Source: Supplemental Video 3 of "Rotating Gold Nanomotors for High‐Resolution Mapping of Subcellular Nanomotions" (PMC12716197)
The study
The authors trap a single gold nanorod (about 164 × 98 nm) with a circularly polarised 785 nm laser, which also spins it, hold it against the surface of a living cell, and use its rotation frequency to read nanometre-scale height changes of the cell surface.

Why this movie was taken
It belongs to a set of three recordings tracking the nanorod's in-plane position at three sites on one living HMEC-1 human endothelial cell: over the nucleus (N1), perinuclear (P1), and perinuclear farther from the nucleus (P2). By order this is probably P2, but neither the caption nor the frames say so, and the file numbering (s001) differs. Single greyscale panel, dark-field (scattered light, no fluorescent marker); the paper says nanorods appear as bright scattering points and the perinuclear zone contains bright organelles. The kilohertz rotation is too fast for the camera. The paper gives 1000 frames at 5 fps (about 200 s); about half the frames in this file are duplicates, so true timing is uncertain. No scale bar.

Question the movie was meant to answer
How does the trapped nanorod move sideways over time at this site on the cell?

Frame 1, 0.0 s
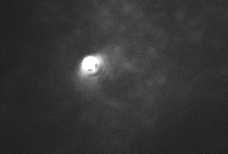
A living HMEC-1 endothelial cell carries a single gold nanorod against its surface, held there by a laser trap that also spins it. The cell's upper boundary is a fluid membrane coated with glycocalyx and backed by an actin-myosin cortex. In cells generally, thermal undulation, cortical contraction and organelle traffic beneath the membrane keep this surface moving by nanometres. The rod feels that motion in two ways: its spin slows as the membrane comes closer, because viscous drag rises near a boundary, and its sideways wandering reflects the balance between the trap, Brownian kicks and any push or drag from the cell surface. This movie can report only the sideways part.

At the start the rod sits as one compact, intense scatterer, its spot saturated and far broader than the rod itself, so neither its orientation nor its spin can be read. Around it, the cell scatters weakly in diffuse patches, probably out-of-focus organelles, which would suit a perinuclear site, though no nuclear edge is clear enough to confirm it. The hazy scatter flanking the rod could be nearby cell material or the rod's own glare. A single frame cannot show whether the rod is free in the trap or stuck to the membrane.

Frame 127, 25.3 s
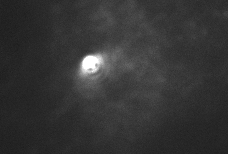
The trap holds the nanorod in place while the cell beneath it keeps rearranging. Over about 25 s the rod stays at essentially the same site, with at most a very slight sideways shift by the end, so any cortical flow or membrane drag here is too weak to carry it away. A rod stuck to a quiet patch of membrane would look equally still, so confinement alone does not prove it is free.

The cytoplasm is less steady: faint scattering patches on the side of the rod where the cell is brighter fade, shift and reappear, and a weak streak below the rod is lost within roughly the first 10 s. These are probably vesicles, lysosomes or mitochondria moved by microtubule motors and cytoplasmic agitation, some passing in and out of focus; they are too blurred to track individually. The haze flanking the rod keeps its shape throughout, which favours the rod's own glare over mobile organelles, though stable cell material could also explain it.

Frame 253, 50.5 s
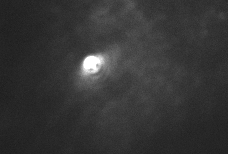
The trap still confines the rod while the cytoplasm near it keeps reorganising. The rod creeps toward the organelle-rich side of the cell, by roughly a sixteenth of the width of its bright core, mostly between about 34 and 48 s and without any jump. It is also at its quietest here, with view-to-view wandering of only about a hundredth of that width. The cell's faint texture does not shift with the rod, so camera or stage drift is an unlikely cause. The trap may be drifting relative to the cell, or the local membrane may be slowly changing its slope or drag under the rod.

Beside the rod, one faint scatterer holds its place for about 17 s, then is lost by about 46 s. It is probably a vesicle or other organelle that stayed put, then moved away or left the focal plane; the rod makes no visible jump as it disappears.

The earlier note that the haze keeps its shape needs softening: its inner rim stays with the rod, as glare would, but its outer part changes, becoming a narrower lobe on the organelle-rich side. Moving cell material probably contributes there, though a small change in rod height or focus could also reshape it.

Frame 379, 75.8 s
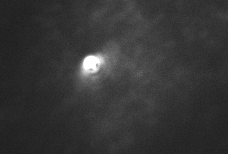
The trap and the cell surface keep the rod in lateral balance: its creep has stopped, and it now wanders about the position it reached near 45 s. The one visible departure is at about 67 s, when the rod steps roughly a twentieth of the width of its bright core away from the organelle-rich side, stays there for two views and is back by 68 s. The earlier creep therefore looks less like steady cortical drag, which should have continued, and more like a slow change of resting point set by the trap or by the local membrane.

The cytoplasm remains active. On the organelle-rich side, a faint elongated scatterer is discernible from about 59 to 67 s, then breaks up into diffuse patches. It could be a mitochondrion or a cluster of vesicles shifting or leaving focus. The rod's brief step falls close to the time it fades, but one coincidence cannot link them.

The faint arcs beside the rod vary only slightly from view to view, so they give no clear sign of a change in rod height. Without the spin signal, membrane height cannot be inferred.

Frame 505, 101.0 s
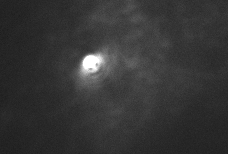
The trap keeps pulling the rod back while the cell beneath it rearranges. From about 88 to 98 s the rod rests slightly off its usual place, by up to a twelfth of the width of its bright core alongside the organelle-rich region. At 98.2 s it jumps back by about an eighth of that width between two neighbouring views, overshoots, and resettles over roughly a second. The rod thus ends near where it began, which strengthens the case for confined wandering over steady cortical drag. A resting point that holds for some ten seconds and then lets go would suit a slowly shifting membrane slope or a loose glycocalyx contact, but movement of the trap would look the same.

On the organelle-rich side, a faint scatterer holds its place until about 88 s; by 97–101 s a broader patch lies closer to the rod. It may be the same vesicle or mitochondrion carried inward, or a second one coming into focus as the first leaves. The patch spreads during the same seconds in which the rod is offset, so an organelle pressing on the surface is possible, though not shown.

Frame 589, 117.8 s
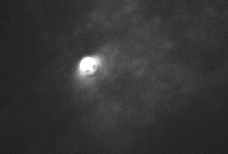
The rod makes its largest sideways move so far. It wanders close to its usual site, with a small offset alongside the organelle-rich region at about 111–114 s, and is still in place at 117.4 s. In the next view, at 117.8 s, it lies about a sixth of the width of its bright core farther from the organelle-rich side. The whole displacement therefore happens within 0.4 s on the labelled clock. A small scatterer on that side, probably a vesicle or other organelle, stays put from about 109 to 118 s, and the rest of the cell's texture does not shift with the rod. This rules out camera or stage drift for this step, though a shift of the laser trap remains possible.

The rod's haze travels with it, as its own glare would, and is somewhat shorter and dimmer at the displaced position; the arcs and notches do not change clearly. The rod may have changed height or tilt as well as sideways position, as a local membrane bulge could cause. A large Brownian excursion, perhaps where the trap is weakened by the nearby membrane, would also fit. Only the rod's return or persistence can help separate these.

The organelle patch near the rod at 101 s fades by about 107 s; whether the later scatterer is the same body is unclear.

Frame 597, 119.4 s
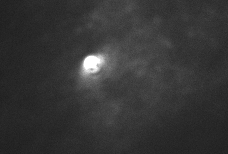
The trap has the rod back at once: in the very next view, 118.2 s, it is at its usual site, and it then only wavers slightly toward the organelle-rich side by 119.4 s. The displaced position was therefore caught in a single view, and on the labelled clock the rod was away for less than about 0.8 s. The scatterer on the organelle-rich side stays put, so the rod again moved relative to the cell. Its return argues against lasting attachment at the displaced site or a permanent trap shift.

How long the rod really stayed out is unknown. In another laser trap in water, a spinning nanorod was held stiffly enough to spread by only some tens of nanometres (PMC11468885), and at such stiffness a free rod would probably recentre in about a millisecond. One displaced view cannot distinguish such a fast excursion from a rod held for a few tenths of a second by a membrane bulge or a glycocalyx contact, and a brief wobble of the trap is also possible.

The rod's haze recovers gradually over the following second, slower than its sideways position, which could mean that height or tilt relaxes more slowly. Several distant scatterers sharpen too, so a focus change is as likely.

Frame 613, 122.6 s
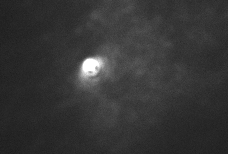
The rod does not settle after its return: it has become more restless. It hops outward by roughly a tenth of the width of its bright core at 119.8 s and again at 120.6 s, each time for one view, then moves out a third time at 122.2 s. From there it jumps by about a fifth of that width to the 122.6 s position, which lies about an eighth of the width from its usual site, alongside the organelle-rich region. The cell's texture keeps its place throughout, so the rod moved relative to the cell.

Several hops in different directions within three seconds do not look like one push from one place. They suit a rod whose confinement has loosened, perhaps because the membrane or glycocalyx beneath it now presses or drags on it intermittently, or because its height in the trap has changed. Recurrent trap jitter would look the same, and whether the rod returns again is not yet known.

The haze moves with the rod and does not shorten clearly this time, so the shortening seen at 117.8 s is not a regular companion of sideways motion. Some faint scatterers fade by the end, through organelle movement or a small focus change.

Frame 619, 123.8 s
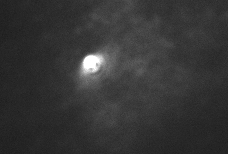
The trap recentres the rod again, answering the question left open at 122.6 s. By the next view, 123.0 s, the rod has slid back alongside the organelle-rich region by about an eighth of the width of its bright core, and afterwards it only wavers slightly. As at 117.8 s, the displaced position was present in one view only. A faint scatterer on the organelle-rich side, probably a vesicle or other organelle, stays put and becomes clearer, so the rod again moved relative to the cell.

Two large excursions that both reverse by the next view argue against firm adhesion. They suit a rod nudged by transient membrane bulges, or by glycocalyx contacts that form and release, though rare Brownian excursions and intermittent trap jitter still fit.

The haze away from the organelles may lengthen slightly over the same second, but by little more than its usual variation. The sharpening scatterer means that a focus change could account for it, so no lag between height and sideways position can be read here.

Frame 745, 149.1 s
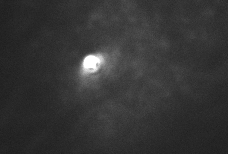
The trap keeps the rod confined with no net travel, but within that confinement the rod becomes much more restless. It makes single-view excursions of roughly a tenth of the width of its bright core at 127.1 and 128.7 s. From about 134 to 147 s it then hops back and forth by a similar amount in many pairs of neighbouring views, often to the organelle-rich side and back. The rod's typical step between views is two to four times larger than in the first minute. The restlessness seen around 117–123 s was therefore not a brief episode.

The hops are abrupt and show no steady direction, so they do not look like cortical flow carrying the rod. Probably its confinement has loosened, because the rod sits differently against the membrane and glycocalyx or at another height in the trap. Intermittent pushing by an active cortex, or a less stable laser, would also widen its wandering.

The cytoplasm keeps turning over. The scatterer on the organelle-rich side, probably a vesicle or other organelle, stays in place until about 141 s, then fades, while faint patches emerge farther out by 145–149 s. Motor-driven transport or movement out of focus could explain this. The hopping starts before the scatterer fades and continues after it, so that organelle is not an obvious cause.

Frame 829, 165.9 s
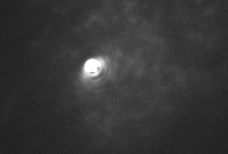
The rod is displaced again, as far as in any earlier excursion. It first keeps hopping, with one larger single-view move toward the organelle-rich side at 151.9 s, then calms from about 156 s, apart from short sideways hops at 161.5 and 162.7 s. At 165.5 s it is still at its usual site; at 165.9 s it lies about a fifth of the width of its bright core away, mostly alongside the organelle-rich region and slightly toward it. The cell's texture does not shift, so this is motion relative to the cell. A large excursion out of a calm spell suggests a discrete event, such as a membrane bulge or a glycocalyx contact, rather than a general loosening, though a rare Brownian excursion or trap jitter remains possible.

The rod's haze travels with it and neither its length nor the arcs change clearly, so there is no sign that this displacement came with a height change. A small scatterer on the organelle-rich side, probably an organelle, is already visible in the views before the move and is brightest as the rod is displaced. It may have pushed on the membrane, or merely come into focus. Whether the rod returns is not yet known.

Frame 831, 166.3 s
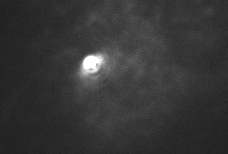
The trap recentres the rod again, answering the question left at 165.9 s. Within about 0.4 s the rod slides back by about a fifth of the width of its bright core, alongside the organelle-rich region and slightly away from it, undoing the last step. The cell's texture stays in place, so the rod again moved relative to the cell. A third large excursion that reverses by the next view argues further against lasting adhesion. It suits a membrane bulge or glycocalyx contact that relaxes quickly, though a rare Brownian excursion or trap jitter fits too.

The small scatterer that was brightest during the displacement, probably an organelle, dims as the rod returns. It may have pressed on the membrane briefly, but near 123 s a scatterer sharpened during a return, so the link is inconsistent and a focus change is as likely. The rod's arcs and haze stay within their usual variation, so this return, like the displacement before it, gives no evidence of a change in height.

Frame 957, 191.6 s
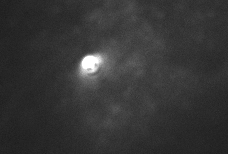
The trap keeps the rod confined, but its resting point shifts. By about 170 s the rod sits slightly nearer the organelle-rich side and alongside it, by about a twentieth of the width of its bright core, and it is fairly steady in the direction toward that side until about 184 s. One hop interrupts this: at 178.8 s the rod lies a seventh of that width out, away from the organelle-rich side, and it is back by 179.2 s. From 184.8 s the restlessness returns, with repeated single-view hops of about a tenth of the width, the last catching the rod outward at 191.6 s. The cell's texture holds its place during the sharpest hops, so these were motion relative to the cell. Alternation between calm and restless spells suggests that contact between rod, membrane and glycocalyx changes over tens of seconds, though variable trap stability still fits.

The haze moves with the rod in the 178.8 s hop, so it reads as the rod's own glare rather than a marker of membrane height.

The cytoplasm keeps reorganising. A streak beside the rod, perhaps a mitochondrion, is visible from about 170 s to 182 s and then becomes a compact patch. Well away from the rod, a diffuse patch gives way to a compact scatterer by 191.6 s, probably vesicles gathering or coming into focus.

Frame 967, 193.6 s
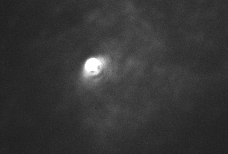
The rod makes two separate excursions on either side of its recent resting point. The trap first brings it back from the outward position of 191.6 s: by 192.0 s it has moved about an eighth of the width of its bright core, toward the organelle-rich side and partly alongside it. It then stays until 193.2 s at the place where it mostly rested from about 170 to 184 s. At 193.6 s it hops on by about a twelfth of that width in the same direction. The net move is about a fifth of the width. Faint patches, probably organelles, hold their places, so the rod moved relative to the cell.

The pause needs no special resting point, because it falls at the rod's usual site. A rod that recentres quickly and is then nudged to the other side would look the same. The nudges could come from Brownian motion, intermittent membrane or glycocalyx contact, or trap jitter.

The compact scatterer seen at 191.6 s dims in place, so it more likely left focus than was transported away.

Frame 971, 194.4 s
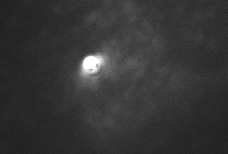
The trap draws the rod back from its 193.6 s excursion. The rod moves about a seventh of the width of its bright core, away from the organelle-rich side and partly alongside it. Most of this happens by the next view, 194.0 s, which returns the rod to its usual site; a smaller move to 194.4 s takes it slightly past. A faint patch on the organelle-rich side, probably a vesicle cluster or mitochondrion, holds its place, so the rod again moved relative to the cell.

This is the same pattern as the earlier large excursions: out in one view and back in the next. Fast recentring by the trap explains the return, while the push that started it could be Brownian motion, a brief membrane bulge or glycocalyx contact, or trap jitter.

The rod's arcs vary no more than they do between other views, and distant patches become clearer mainly by 194.4 s, so a focus or compression change is enough to explain what is seen around the rod. Nothing here reports a change in membrane height.

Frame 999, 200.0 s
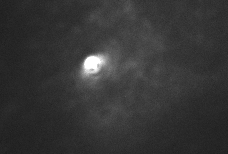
The rod stays restless to the end. It hops at 194.8 s by about a tenth of the width of its bright core, alongside the organelle-rich region and slightly away from it, and is back near its usual site in the next view. Further outward hops of about a tenth follow at 196.0 and 197.6 s, each for one view, and its wandering here is as broad as at any time in the recording. A faint patch on the organelle-rich side, probably a vesicle cluster or mitochondrion, stays put throughout, so these hops are motion relative to the cell and are not matched by any visible organelle movement. Farther away, a patch blurs and spreads, through organelle movement or loss of focus.

Over the roughly 200 s labelled, the rod shows confined wandering that is small for about 80 s and becomes two to three times broader after about 120 s, with a few excursions of up to a fifth of the width that reverse by the next view. That argues against lasting adhesion or steady cortical drag. Changing contact with membrane and glycocalyx probably contributes, but trap jitter is not excluded without a control away from the cell.

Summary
A circularly polarised laser trap holds and spins a gold nanorod against a living HMEC-1 cell. The rod's sideways position reflects trap stiffness, Brownian kicks and forces from the membrane, glycocalyx and actin cortex. The spin, which reports height, cannot be seen here.

For about 80 s the rod wanders only slightly, with steps between views of about a fortieth of the width of its bright core, on top of a slow creep toward the organelle-rich side between about 34 and 48 s. It becomes more restless after about 85 s and clearly so from 118 s, when typical steps are two to three times larger, with calmer spells at about 156–165 and 170–184 s. Large excursions at 117.8, 122.6, 151.9, 165.9, 178.8 and 194.8 s reach up to about a fifth of the width. Each is present in one view and largely reversed in the next, 0.4 s later on the labelled clock. Averaged over several seconds, the rod ends about a tenth of the width toward the organelle-rich side. The cell's faint texture drifts the opposite way by a similar amount, so neither camera drift nor drag by that visible movement explains the offset. Meanwhile, faint scatterers, probably vesicles or mitochondria, shift, fade and reappear.

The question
The rod moves by confined wandering with a small slow offset, growing restlessness and rare, quickly reversed excursions. The movie answers this fairly well for sideways position. The cell's texture does not shift in the excursion views, so the rod moved relative to the cell. The two companion recordings, at other sites, show the same kind of single-view excursions, so these are not special to this site.

Distances in nanometres, trap stiffness and true dwell times remain unknown, because there is no scale bar, the spot is saturated and each excursion fills only one view. After slow drift is removed, the rod's position in one view hardly predicts the next, as expected if the trap recentres it faster than the camera samples. Trap jitter is not excluded, and the site's identity as P2 is unconfirmed.

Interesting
1. The rare excursions are larger than the rod's ordinary wandering would predict from a simple harmonic trap of constant stiffness. Transient glycocalyx contacts, membrane bulges or trap jitter could each add such rare events, and so could a stiffness that changes with time. Confidence is low to moderate. Compare a rod away from the cell, then remove glycocalyx enzymatically or inhibit myosin II, with laser position monitored and faster imaging.

2. The rod's wandering broadens with time but pauses in calm spells. Its contact with the membrane, or its height in the trap, may change over tens of seconds. Confidence is low, since laser stability was not recorded here. Record spin simultaneously: if closeness to the membrane sets the confinement, rotation frequency should change with each restless spell.

3. Nearby organelle-like scatterers come and go with little consistent rod response, although one was brightest during the 165.9 s displacement. The cortex may shield the surface from most traffic beneath it. Confidence is low because focus changes confound this. Label lysosomes, mitochondria and actin, and test for correlation before and after microtubule depolymerisation.

